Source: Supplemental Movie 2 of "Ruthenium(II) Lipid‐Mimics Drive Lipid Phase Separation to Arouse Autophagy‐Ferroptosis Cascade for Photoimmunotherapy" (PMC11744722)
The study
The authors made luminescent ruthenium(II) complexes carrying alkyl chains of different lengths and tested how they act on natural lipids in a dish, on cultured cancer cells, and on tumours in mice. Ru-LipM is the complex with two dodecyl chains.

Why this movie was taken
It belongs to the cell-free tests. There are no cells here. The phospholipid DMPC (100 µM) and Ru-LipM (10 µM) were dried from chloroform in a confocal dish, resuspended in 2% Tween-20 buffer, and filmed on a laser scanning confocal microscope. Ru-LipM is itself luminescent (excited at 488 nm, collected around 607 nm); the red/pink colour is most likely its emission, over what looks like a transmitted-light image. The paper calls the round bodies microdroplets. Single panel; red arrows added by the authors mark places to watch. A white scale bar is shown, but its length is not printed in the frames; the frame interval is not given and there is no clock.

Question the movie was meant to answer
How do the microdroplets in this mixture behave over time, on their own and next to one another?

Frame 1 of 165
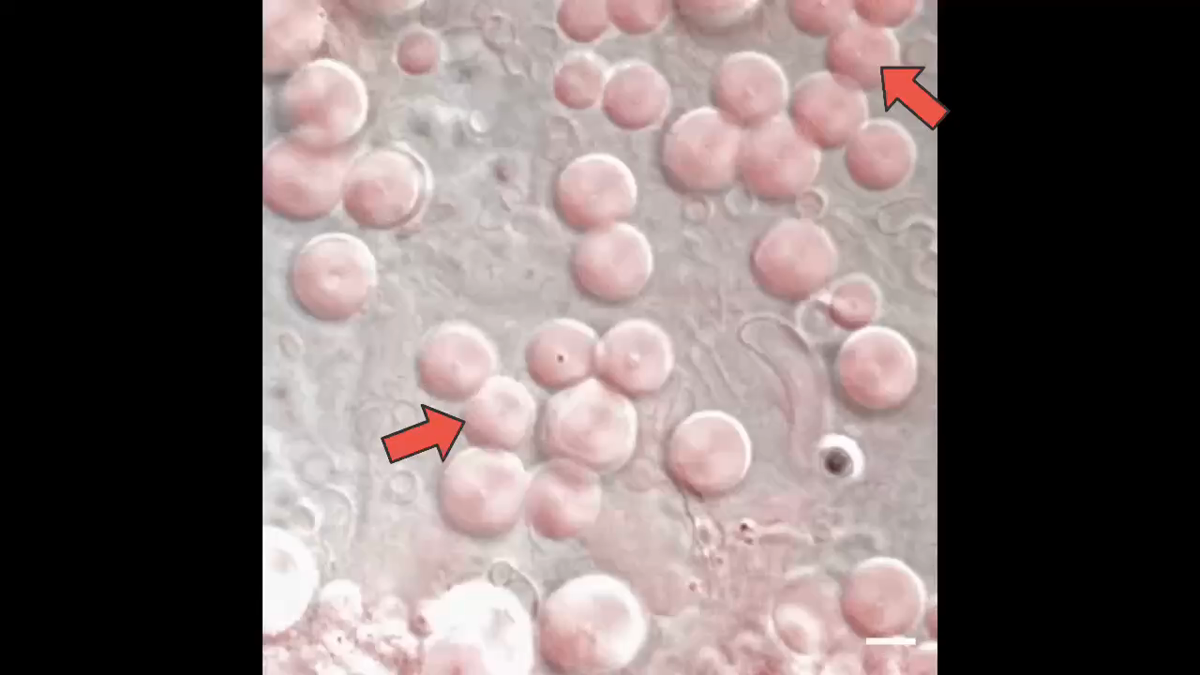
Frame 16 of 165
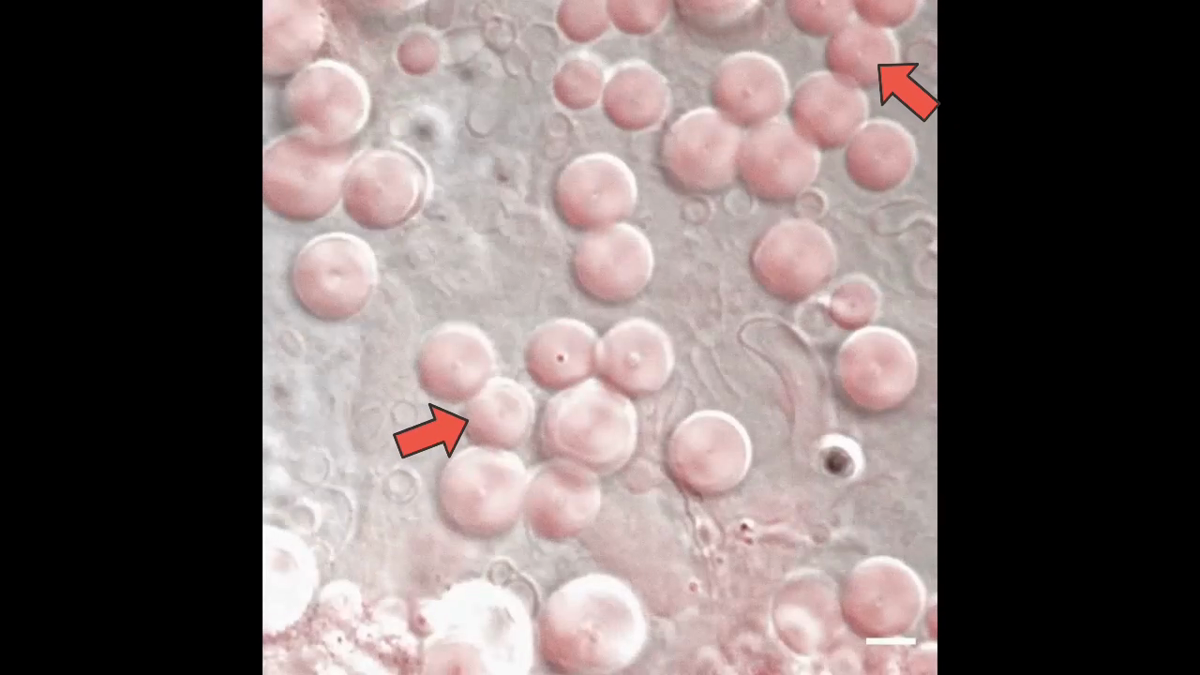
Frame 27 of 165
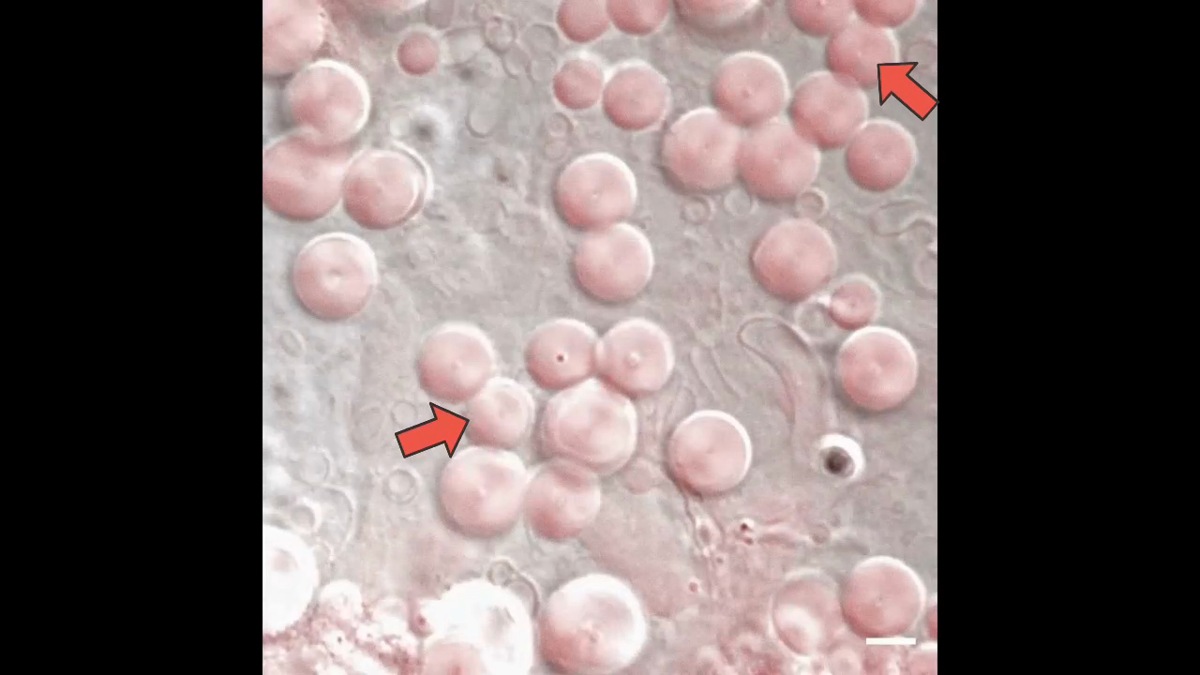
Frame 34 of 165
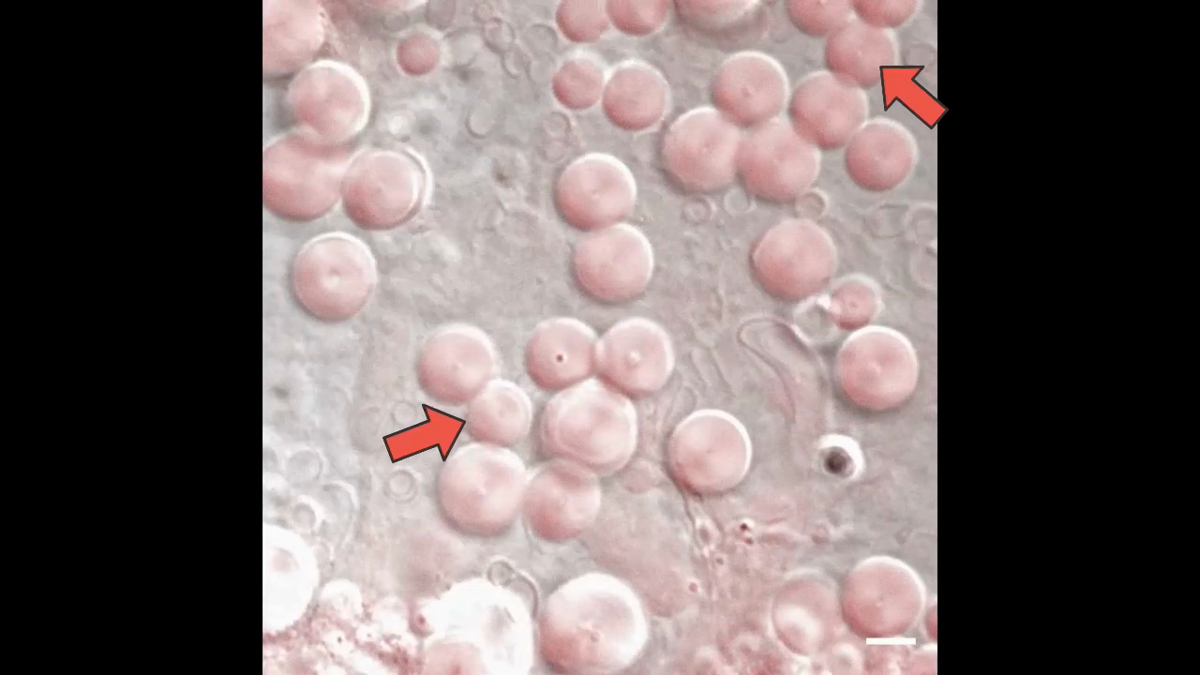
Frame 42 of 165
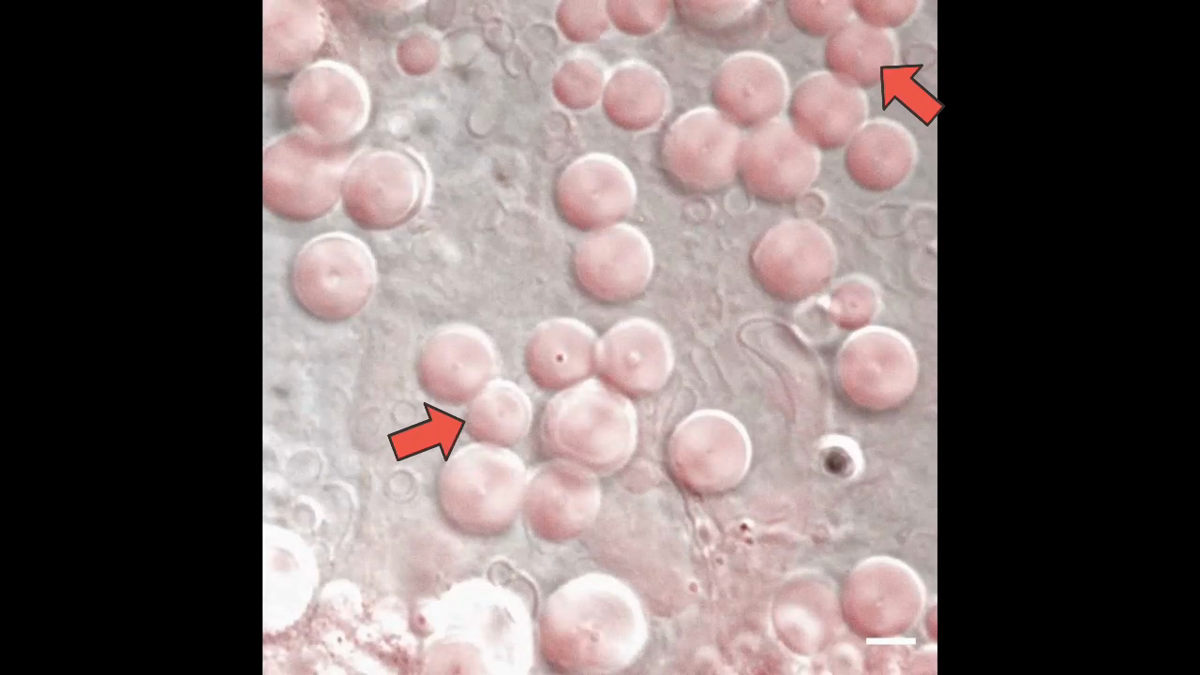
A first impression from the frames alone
Most surviving droplets widen although two others drain away. Seen and measured in the notes: most isolated droplets end 4-7% wider, with a steady gain per recorded image, and a small isolated droplet is not consumed. If they are spheres, the summed gain over the field would exceed the volume of the two lost droplets. Established: closed ripening should conserve droplet material and shrink the smallest. Inference: the droplet phase is probably still being fed by film, vesicles, Tween-20 or water, so the lost droplets shrank against a rising background. That makes a local cause for their loss more likely. Spreading on the glass remains possible.

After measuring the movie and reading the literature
Most droplets widen steadily while three others shrink
In a dish of lipid and a light-emitting ruthenium compound, 22 of 23 surviving droplets slowly widened, typically by about 6%, including a small lone one, while two others vanished and one shrank; the droplets may still be taking up material, but flattening on the glass has not been ruled out.

The test that would settle the cause, true droplet volume from z-stacks, cannot be run on these files. What can be checked is the widening, and it is real.

The movie is a slideshow of about 11 recorded images, each held for some 15 frames. Following outlines from image to image, with a synthetic 5% enlargement as positive control, 22 of 23 tracked survivors widened, by a median of about 6.5% and steadily. The smallest isolated droplet gained 9%. Free and touching droplets widened alike.

It is not a zoom or focus effect. Fixed marks keep their spacing (x0.997) and a dark bead its size. In 5 of 15 tested neighbouring pairs the centres moved apart by almost exactly the sum of the radius gains, two more came near, and eight did not, partly because droplets slid or were not in firm contact.

Meanwhile two marked droplets vanish and a third, unmarked, shrinks by about 10%. If the bodies are spheres, survivors gain 2.5 times what the three lose; as discs of constant height, 1.5 times. Closed ripening fits poorly. In the other movie a film breaks into droplets, and 14 of 14 hand-picked ones widened by 4-25%; an automatic run there was mixed and unreliable.

Ongoing uptake of material is the best explanation (inferred, about 55%). Redness inside droplets stays at 0.98 of its start rather than the 0.83 expected for dilution, on an uncalibrated overlay. Two results go against it: film patches keep their redness and growth does not depend on nearness to the film at the bottom. Flattening on the glass, about 27%, remains open.

The first reader's step from 'rising background' to 'local cause for the losses' is not demonstrated. All three shrinkers touch neighbours, but so do 19 of 25 tracked droplets, giving a chance probability of 0.42, and the neighbours hold no consistent excess at the end.

The paper describes drop formation and 'fusions' and shows growth in Movie 1 without measuring it; Fig 1E and Fig 2 hold no size data, nor does the supplement text searched, whose images could not be opened. Steady growth of supplied droplets without loss of the small ones is known from another coacervate (PMC8217494). What is left as new is this mixture: an expected event in a film still being hydrated.

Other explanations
1. Flattening or spreading on the glass at constant volume, about 27%. For: steady, field-wide widening; unrelated to film position; touching partners would also be pushed apart; a thin optical section would keep redness constant. Against: Movie 1 widenings of 19-25% would need 30-36% loss of height; the film is visibly being converted there. Not excluded.
2. Swelling by water or Tween-20 only, about 12%. For: Tween-20 swells lipid vesicles (PMC9208007, a check, another object). Against: redness ratio 0.98 against 0.83 expected, subject to the display caveat.
3. Closed Ostwald ripening, about 5%. Against: the smallest isolated droplet grows 9%; shrinkers have R 34-39 px, ordinary sizes; gain exceeds visible loss. For: losers outside the focal plane or field are unseen, and many very small circles in Movie 1 could not be judged.
4. Zoom, drift or focus artefact, about 1%. Against: fixed marks x0.997, bead, pair separations.

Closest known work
PMC8217494 (opened), nearest: confocal radius tracking of single coacervate droplets; supplied droplets grow continuously with no shrinkage of small ones, used to argue against Ostwald ripening. Same: gradual widening of nearly all droplets, small ones included. Differs: enzyme-fuelled ATP/peptide coacervates, none vanish. Left as new: only that a DMPC/Ru-LipM/Tween-20 mixture does so while a few droplets shrink.
PMC6381169 (opened): surfactant vesicles become sponge-phase droplets on glass by fusion, with no ripening-like shrinkage. Differs: heat jump, no phospholipid, no steady widening measured.
PMC9208007 (opened): Tween-20 swells sub-micrometre phospholipid vesicles. Differs: vesicles, not droplets.
PMC11455911 (not opened, abstract only): ripening in surfactant-stabilised emulsions.
Searches found no other paper on growth of Ru-lipid/DMPC droplets.

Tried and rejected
Absolute edge fitting: too noisy with one-sided shading, replaced by profile correlation with a synthetic 5% control. Direct first-to-last matching failed for droplets that moved. Size law dR about R^0.56: range too narrow to tell surface-limited growth from proportional swelling. Automatic small-circle detection in Movie 1: picked up texture. Contact as the cause of loss: not distinguishable from chance. Nearness to film as the cause of growth: no relation. Lost material in neighbours: transient excess in 16 (+0.54 px) and 21 (+0.82), gone by the end. First load of Movie 1 ran out of memory.

